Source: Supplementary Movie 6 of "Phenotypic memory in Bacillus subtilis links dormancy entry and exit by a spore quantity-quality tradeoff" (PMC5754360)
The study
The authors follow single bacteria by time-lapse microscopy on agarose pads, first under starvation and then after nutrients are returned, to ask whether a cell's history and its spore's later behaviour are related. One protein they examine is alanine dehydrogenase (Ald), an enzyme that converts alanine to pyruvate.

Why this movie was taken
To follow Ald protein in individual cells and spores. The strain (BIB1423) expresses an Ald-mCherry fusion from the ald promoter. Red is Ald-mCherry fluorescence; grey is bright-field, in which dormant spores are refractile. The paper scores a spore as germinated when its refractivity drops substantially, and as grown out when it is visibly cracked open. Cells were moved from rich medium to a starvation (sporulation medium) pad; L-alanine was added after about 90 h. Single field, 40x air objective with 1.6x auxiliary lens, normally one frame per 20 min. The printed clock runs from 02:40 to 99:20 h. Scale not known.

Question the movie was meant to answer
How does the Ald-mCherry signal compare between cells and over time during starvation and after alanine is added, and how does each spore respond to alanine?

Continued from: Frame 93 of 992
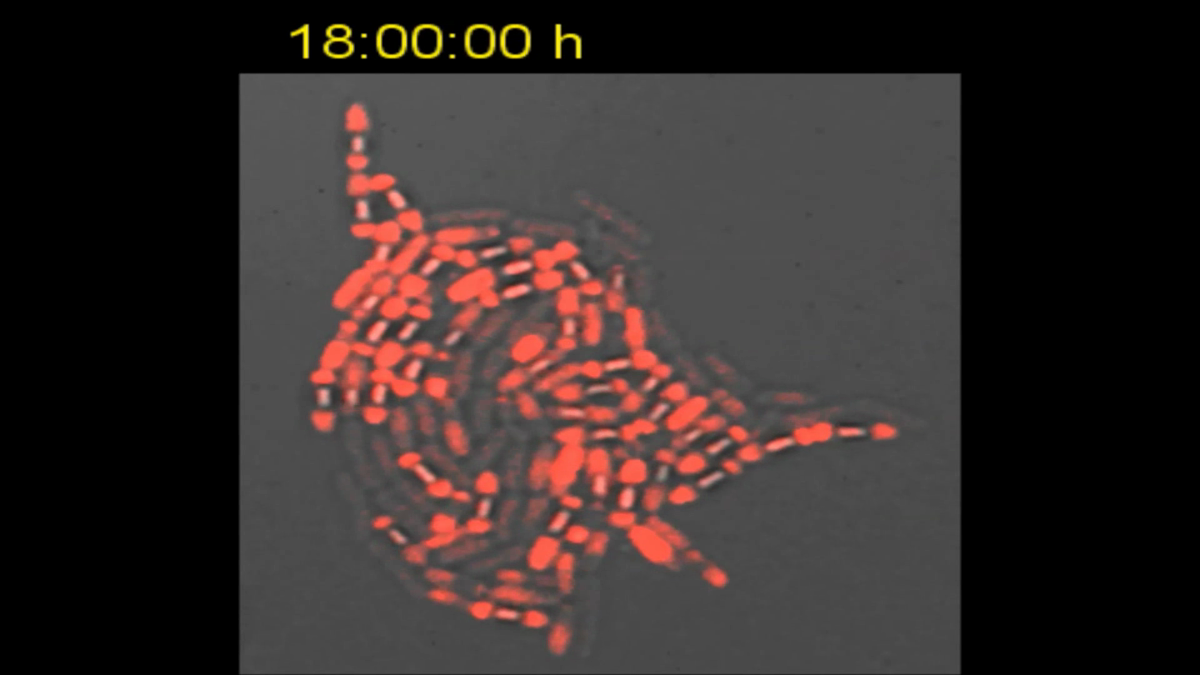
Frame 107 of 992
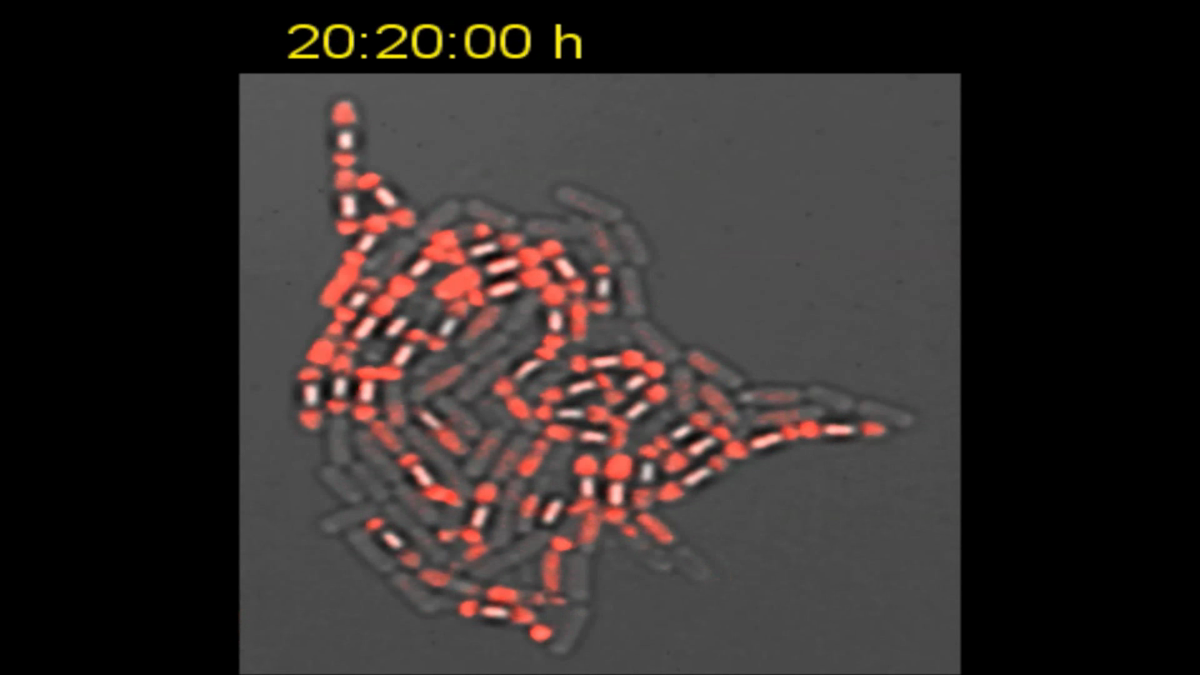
The colony is sorting into persistent sporulating mother cells and Ald-rich cells that collapse. Several plump cells without an obvious spore lose their Ald-mCherry abruptly: one in the central whorl by 18:20, one beneath the arch by 18:40, and the large cell from the chain bend between 19:20 and 19:40. This last cell carried a pale tip from 08:40 that never became refractile, so it may have started sporulation and failed, or the tip may never have been a forespore. Such loss again fits membrane rupture better than proteolysis.

Most sporulating cells keep bright end lobes around refractile forespores. A few, including one in the left raft and one in the lower centre, lose much of their lobes by 19:20, probably through mother-cell lysis. The left-raft spore then looks less Ald-tinted, so part of its earlier signal may have come from surrounding mother-cell cytoplasm. A dim inner-whorl cell gains a refractile end by 20:00, showing that sporulation is still starting to mature in laggards.

Sharper focus at 20:20 reveals many Ald-poor rods with walls still standing; whether these rods are alive is unclear.

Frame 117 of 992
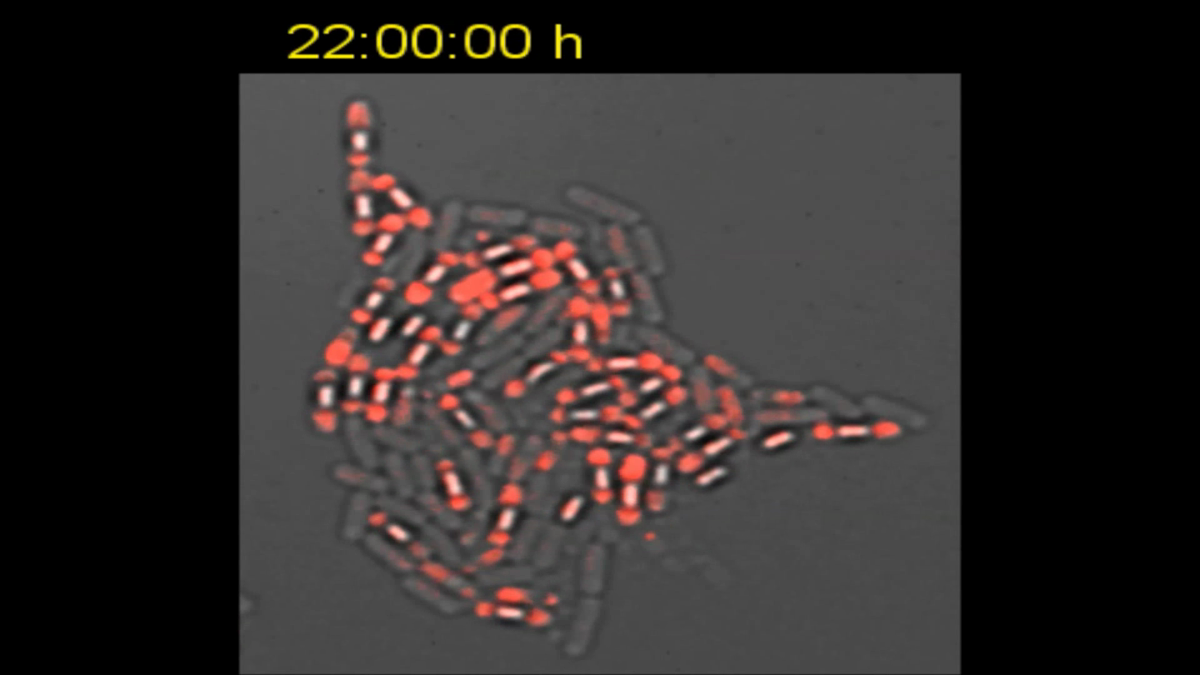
Mother-cell lysis is now releasing spores, while Ald-rich cells without a visible spore keep rupturing. In the side chain the inner spore, and another spore beside its base, lose their bright end lobes between 20:40 and 21:20; a left-raft spore loses its large lobe by 21:40. All three remain refractile, as expected if cortex and coat protect them while autolysins open the mother-cell wall.

The released spores keep an Ald-mCherry tint after the surrounding cytoplasm has gone, whereas one beneath the arch is nearly untinted. This strengthens the case that spores package Ald, probably in differing amounts, although refractility still complicates comparison.

Among spore-less cells, the long Ald-rich one linking the left raft to the free chain vanishes by 20:40, breaking that link; others vanish beneath the colony by 21:20 and 21:40, the last leaving a speck. Nearby Ald-poor rods stay ghostly even when focus sharpens at 22:00, suggesting wall breakdown, but many elsewhere still stand.

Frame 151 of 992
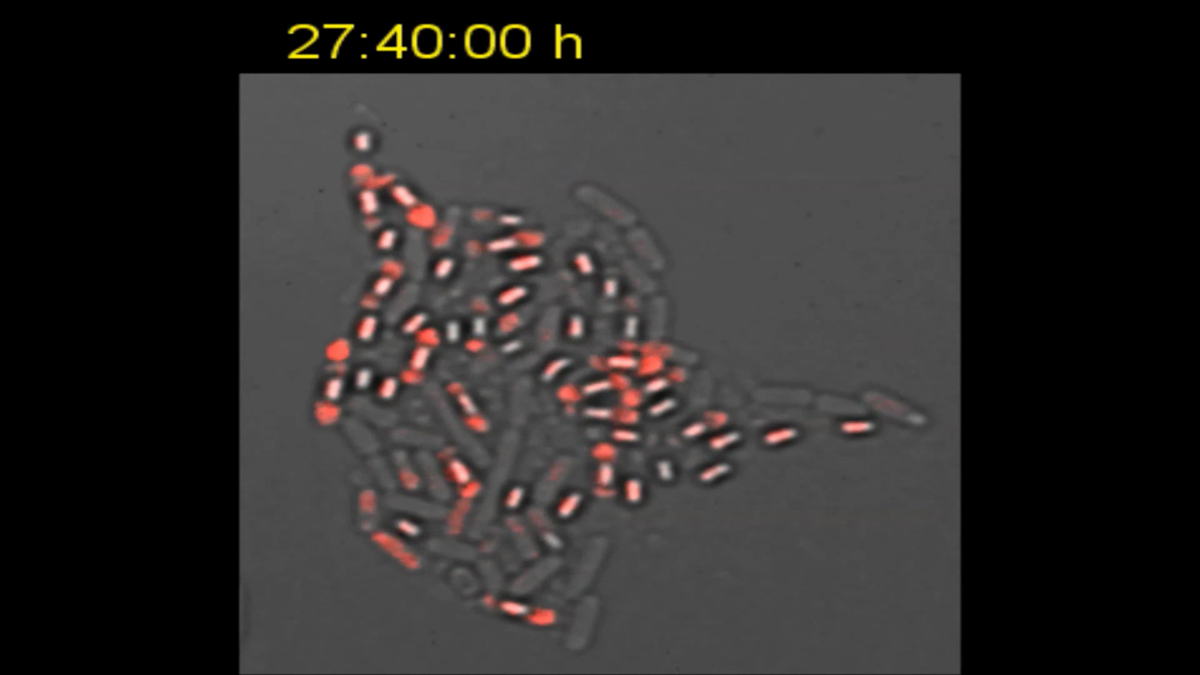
Mother-cell lysis becomes widespread and runs cell by cell. The side chain's outermost spore loses both end lobes by 24:00, and several left-raft spores follow by 26:00. Under the arch, a large Ald-rich lobe and the cap across its spore vanish together between 26:00 and 26:40, as expected if they shared one mother-cell cytoplasm. Most freed spores remain refractile and keep their Ald-mCherry tint, so much of it probably lies inside the spore. Lobes persist longest in the right-hand cluster, left edge and upper-left chain.

Not every forespore matures. At the lower edge a spore-sized body lies between two Ald-rich lobes from about 22:40, but by 24:40 it is a dull oval and stays so after its lobes are lost. It is probably a forespore that failed to dehydrate or rehydrated early.

Some Ald-poor cells were evidently still alive. New refractile spores with little tint mature beneath the arch by 24:40 and near the right bend by 26:00, suggesting that late sporulators package less Ald. In the lower colony, one rod looks unusually long from 24:40, and a few cells look more Ald-rich from 26:00. Survivors may be feeding on lysed siblings, whose alanine could induce ald, but aligned cells or refocusing could look similar.

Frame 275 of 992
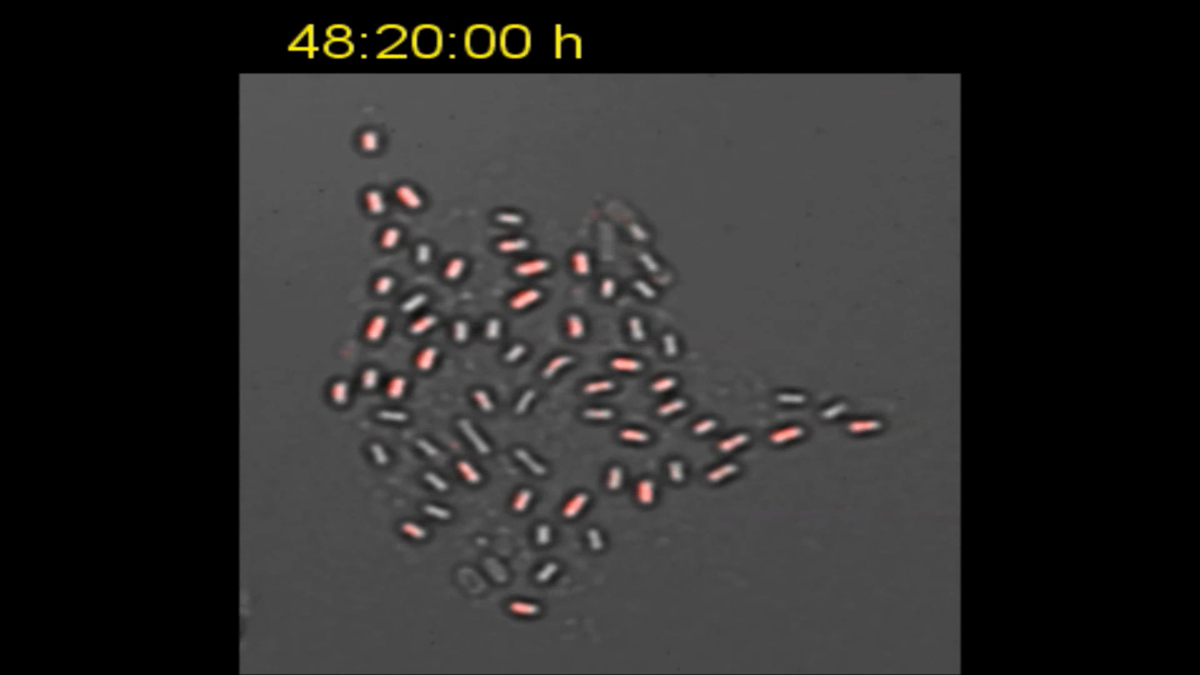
The lineage completes its conversion into free spores. Mother-cell lysis strips the last Ald-rich lobes, clearing the right-hand cluster by about 34:20, the upper-left chain by 36:00 and the left edge by about 40:00. The spores keep their tint for hours afterward, so Ald is probably stable inside the dehydrated core.

A second sporulation wave runs through the standing Ald-poor rods, showing that many were alive, perhaps fed by lysed siblings. Refractile forespores mature in the lower colony, outer right chain and side chain, mainly from 30:00 to 41:20, and most mother-cell outlines then disappear. All sixteen or so of these late spores are nearly untinted, strengthening the link between late sporulation and low Ald. Some look unusually long, perhaps from incomplete maturation or paired spores.

One late spore does not stay dormant: at the lower edge it is refractile from 35:40 to 41:40, then dull by 42:00, probably through premature rehydration. It joins the oval beside it that never became refractile.

By contrast, an Ald-rich spore-less cell at the lower-left edge vanishes between 28:00 and 28:20. After 44:40 little changes; a few pale rods remain at the upper right.

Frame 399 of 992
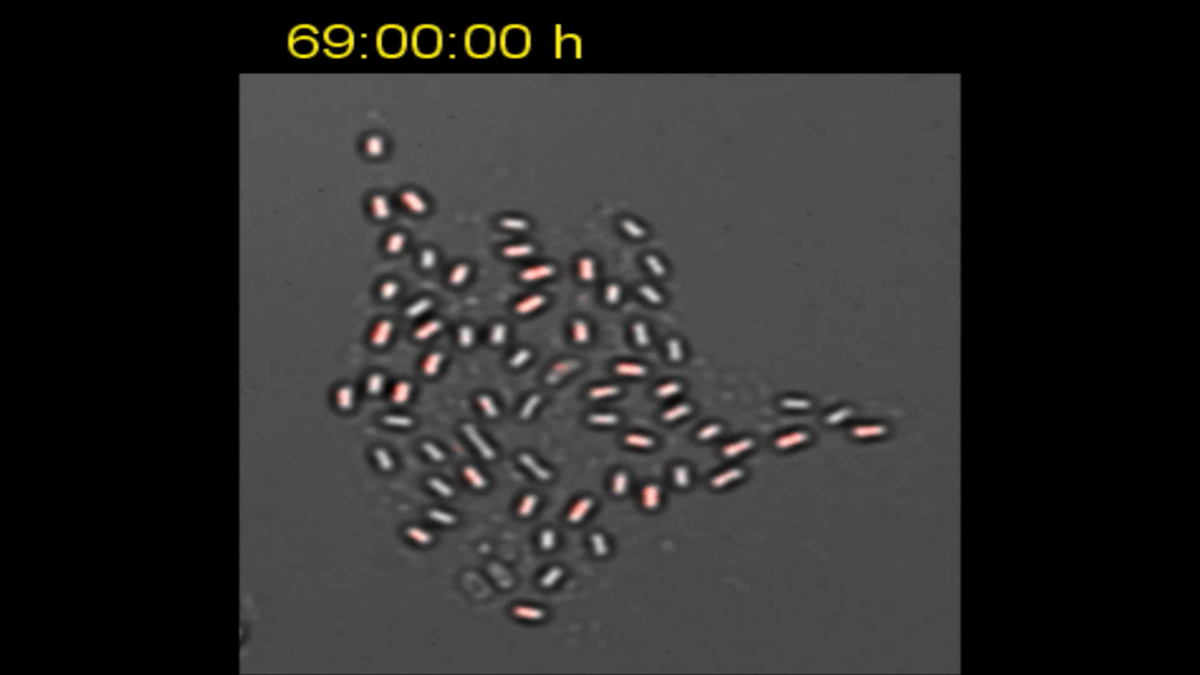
Almost all the spores are now dormant, holding their refractility without visible growth through more than 20 further hours of starvation. Their Ald-mCherry differences also largely persist: tinted and nearly untinted neighbours keep their rank. Small shifts in tint track refractility and focus, so this supports a stable, spore-enclosed Ald pool with little turnover.

One Ald-tinted spore near the colony centre breaks this pattern. Unusually curved, it is still refractile at 63:40 and dull by 64:00, then holds some Ald-mCherry in a patch and shows no outgrowth by 69:00. So abrupt a change fits rehydration before any alanine was added, through spontaneous germination or a faulty cortex or coat, better than slow decay. Alanine leaking from dead siblings could have triggered it, but similar spores nearby did not respond.

At the upper right, the last mother-cell remnants clear: a pale rod disappears by 52:00, and faint Ald-bearing remains around the spores by 58:40. The two dull spores at the lower edge persist unchanged, one of them the late spore that lost refractility at about 42:00, so premature loss of dormancy is rare but not unique to the curved spore.

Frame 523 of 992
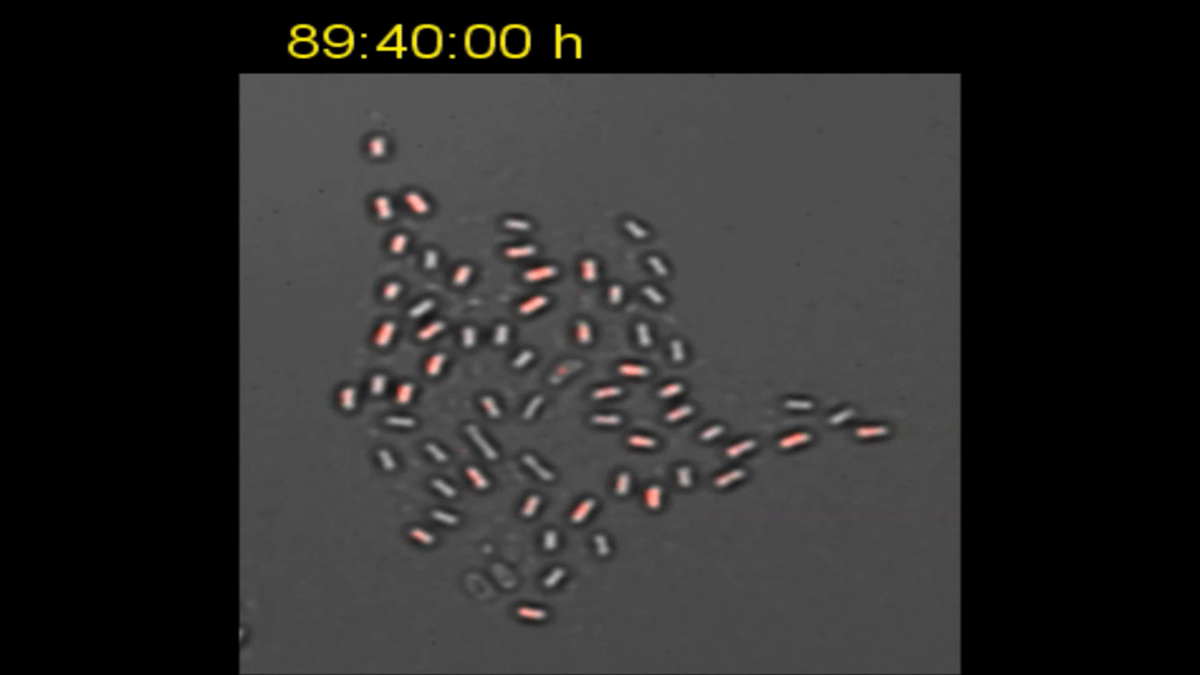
The spores remain dormant for another 20 h, and no new one germinates: all that were refractile at 69:00 are still refractile at 89:40, in the same places and without outgrowth. They look duller together around 82:40 and then recover, which fits a focus change and not germination, because a spore that has lost its dipicolinic acid and rehydrated its core would not become refractile again.

Ald-mCherry rank also holds, with tinted and nearly untinted neighbours keeping their order, as expected where the dry core allows little synthesis or proteolysis.

The curved spore near the centre stays dull, its remaining Ald concentrated in a small patch. With no growth more than 24 h after it dulled, it is probably stalled for lack of nutrients or dead. The two dull spores at the lower edge also do nothing further.

This is the baseline just before alanine: spores from one lineage, starved together on one pad, but carrying different Ald stores.

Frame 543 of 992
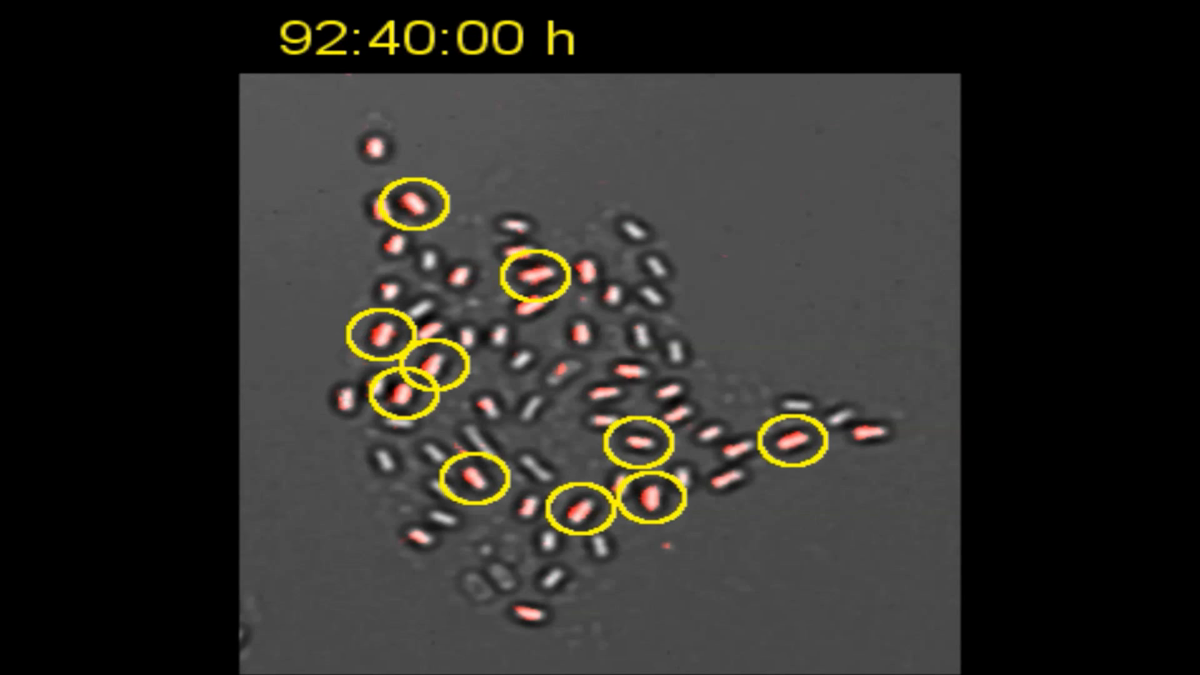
The spores are still dormant: every one that was refractile at 89:40 remains so at 92:40, in place and without outgrowth, so no response to L-alanine is visible yet, even if it has already been added.

Ald-mCherry brightens abruptly between 92:20 and 92:40, but this is unlikely to be new synthesis. Dehydrated cores should make almost no protein, and the long-dulled curved spore and specks of debris brighten in the same step, with the signal shifted slightly off the spores, so an imaging or display change is more likely. Rank still holds. Some spores I called nearly untinted, including one at the top of the arch and a pair in the left raft, now show a trace, suggesting that Ald stores are graded rather than simply present or absent.

The authors ring ten spores, all Ald-rich, though other Ald-rich spores are left unringed. They are probably flagging the highest-Ald spores, or those about to germinate first; neither is yet shown.

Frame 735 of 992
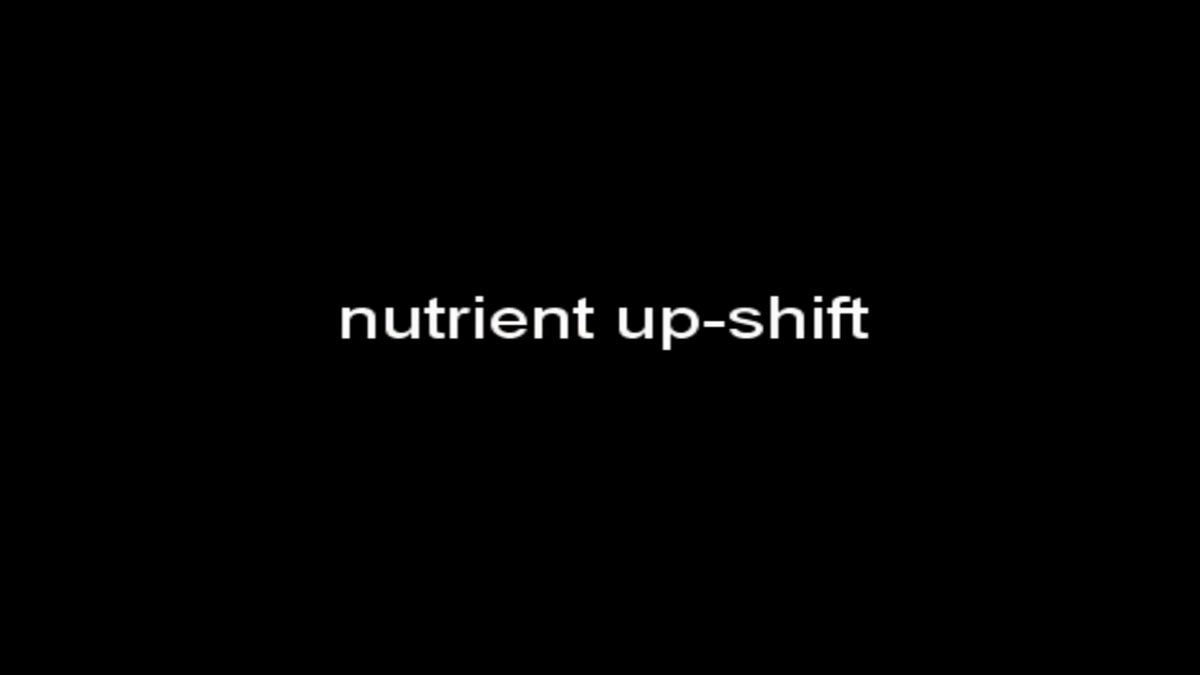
The spores show no new biological change here: the clock holds at 92:40 on one still image, and the "nutrient up-shift" card then marks the change of conditions. The card's position suggests that the spores at 92:40 had probably not yet met L-alanine, so their lack of germination there belongs to the starvation baseline and should not be read as a slow response, as my last note left open.

What follows can separate two steps. Alanine should first act on germinant receptors, known from other work to trigger dipicolinic acid release and core rehydration within minutes once a spore commits, though the wait before commitment varies widely. Refractility loss will report that step. Only a rehydrated core should let stored Ald convert alanine to pyruvate, so Ald might be expected to help outgrowth more directly than germination. If the ringed Ald-rich spores also germinate sooner, stored Ald, or something inherited alongside it, may influence the earlier step.

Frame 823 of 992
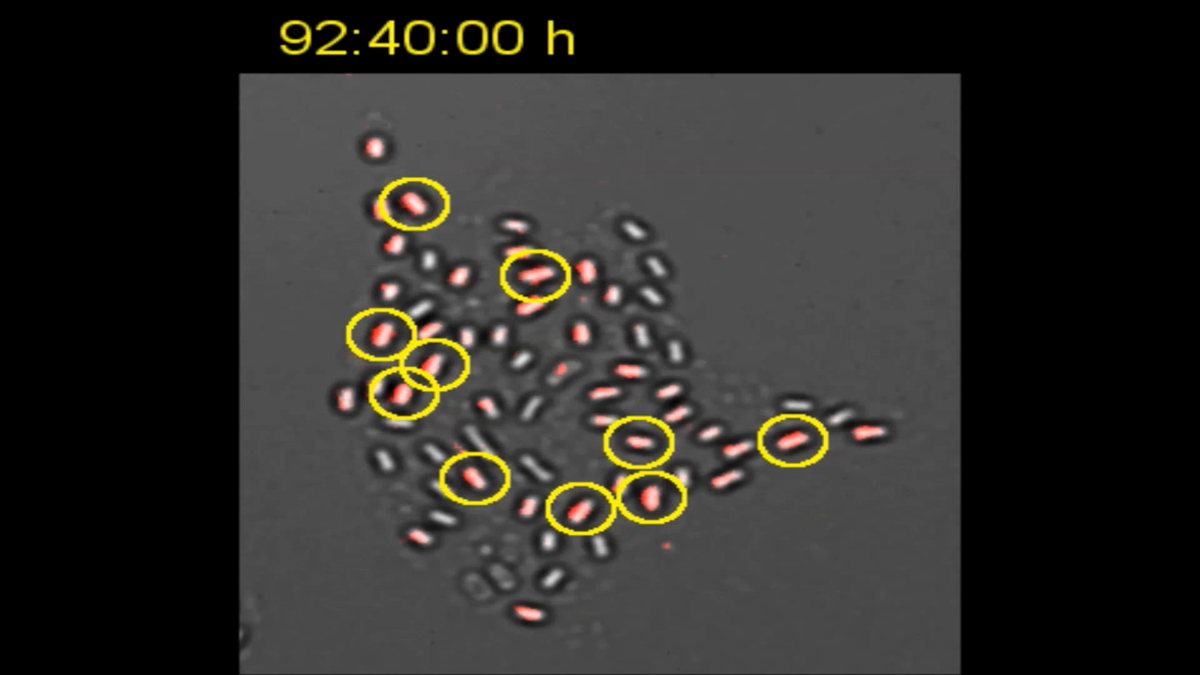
The spores have not visibly responded yet. The clock still reads 92:40 after the up-shift card, and the same spores are refractile, in place and without outgrowth. The picture is the same one shown before the card, so no biological time has passed and it is best read as the last starved state shown again, not as a first moment of exposure to alanine.

As a starting point it shows how history is built into the spores. Ald-poor spores cluster along the outer right chain and in the lower colony, where the second sporulation wave ran, while the ten ringed spores are all Ald-rich. Several long, late-formed spores in the lower colony are also less refractile, perhaps because they matured incompletely. Ald content is therefore tangled with sporulation timing and perhaps spore quality, so any difference in germination could not be credited to Ald alone.

